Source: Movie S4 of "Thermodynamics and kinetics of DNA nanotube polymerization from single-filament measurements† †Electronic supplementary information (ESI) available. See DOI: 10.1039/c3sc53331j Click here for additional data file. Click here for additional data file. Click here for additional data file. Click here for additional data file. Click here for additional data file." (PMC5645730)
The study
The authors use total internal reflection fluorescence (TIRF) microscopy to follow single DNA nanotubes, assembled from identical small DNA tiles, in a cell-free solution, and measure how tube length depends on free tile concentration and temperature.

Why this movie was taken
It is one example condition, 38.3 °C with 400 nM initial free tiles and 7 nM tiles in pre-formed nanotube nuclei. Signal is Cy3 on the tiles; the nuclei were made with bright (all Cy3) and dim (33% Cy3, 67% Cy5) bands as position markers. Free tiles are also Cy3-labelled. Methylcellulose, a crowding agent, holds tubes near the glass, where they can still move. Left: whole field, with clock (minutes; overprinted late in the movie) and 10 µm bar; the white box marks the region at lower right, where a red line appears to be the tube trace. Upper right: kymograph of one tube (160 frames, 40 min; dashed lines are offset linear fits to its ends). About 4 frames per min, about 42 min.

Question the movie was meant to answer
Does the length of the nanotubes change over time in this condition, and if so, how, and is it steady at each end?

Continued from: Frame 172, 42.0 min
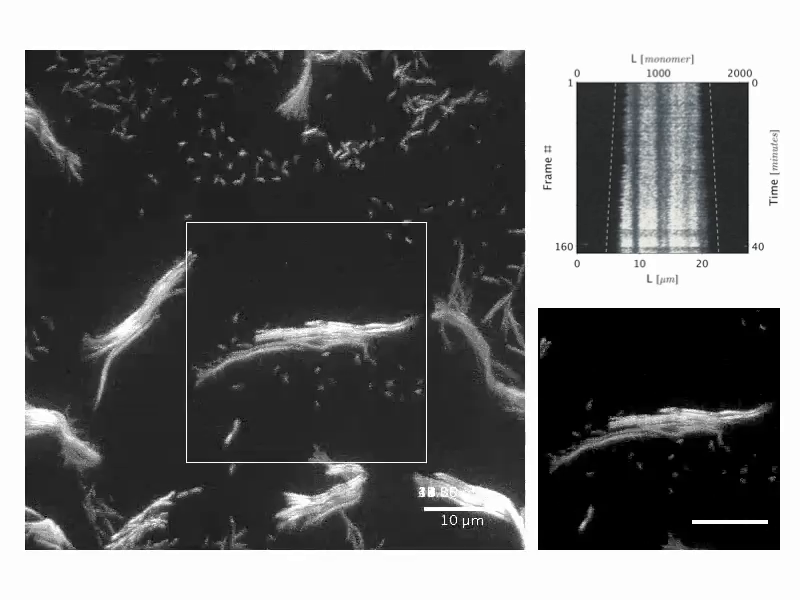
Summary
DNA tiles pair through weak sticky ends into hollow tubes, probably joining and leaving mainly at the rims, so net growth depends on free tile concentration and temperature. No fuel is spent. Here, joining modestly outpaced leaving. The boxed tube lengthened from about 11.6 µm at 0 min to 12–12.5 µm at 16 min and 14–14.5 µm at 36–42 min. Its growth was slow beside its motion: it slid by micrometres within a minute, mostly lengthwise, while its tips explored new paths through the methylcellulose. Whole tubes also met and parted. Two tubes right of the box became one continuous contour between about 17 and 18 min and stayed so until the end, probably by end-to-end joining. The arched tube near the left edge is probably two tubes side by side: a second tip peels off and folds back, and a gap opens between two strands at 36–38 min. A short tube of about 6 µm probably broke into pieces of about 4 and 2 µm at 40 min. The last frames are a projection of all positions, not a new state. Clocks run up to about 0.5 min ahead of my labels, which changes no conclusion.

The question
Yes, the boxed nanotube lengthens, by 2.5–3 µm or about a quarter. The single frames show this directly, but fuzzy tips and sliding hide the rate at each end. The kymograph separates them: the nucleus bands keep nearly constant spacing while both edges move outward, with fits of about 0.035 µm/min per end. The two ends are similar on average, but growth does not look steady: both signal edges hardly move before about 18 min and then spread at 0.03–0.04 µm/min each, and the frame-by-frame length behaves the same way. Part of this could be detection, since the tubes also brighten with time. The straight neighbour shows no such early pause and gains about 5 µm, from roughly 12 to 17 µm. The companion movie without free tiles shows tubes shrinking by about 0.15 µm/min at this temperature, so the free tiles account for the reversal. The movie answers clearly for net growth, less so for steadiness, because few tubes stay measurable.

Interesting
1. *Joining and breakage.* Both change length in jumps, separate from tile addition. Fairly sure of each: the joined contour persisted over 23 minutes without a bright overlap, and the broken tube lost one bright end band while the lengths and signal of the two pieces add up. Each is a single event. Mix nuclei of two colours, then compare joining with and without strands that block the sticky ends.

2. *Side-by-side pairing and snaking.* Methylcellulose bundles DNA-tile filaments in other work (PMC9134502), and it probably also resists sideways movement more than sliding. Fairly sure of the pair and of the lengthwise bias, which a rod shows even in plain fluid, though less strongly; less sure of the cause. A paired tube can look longer by sliding, so growth should be read from single tubes. Compare pairing and diffusion across methylcellulose concentrations.

3. *More very short tubes late.* They appear from about 28 min and number two to four per frame at the end, against one or two in the first minutes and almost none around 15–25 min. They could be new nucleation, fragments, or tubes settling toward the glass; at least one late piece is probably a fragment. Unsure: the counts are small. Count them in many fields, with a free-tiles-only control and banded nuclei, since fragments should carry bands and new tubes should not.

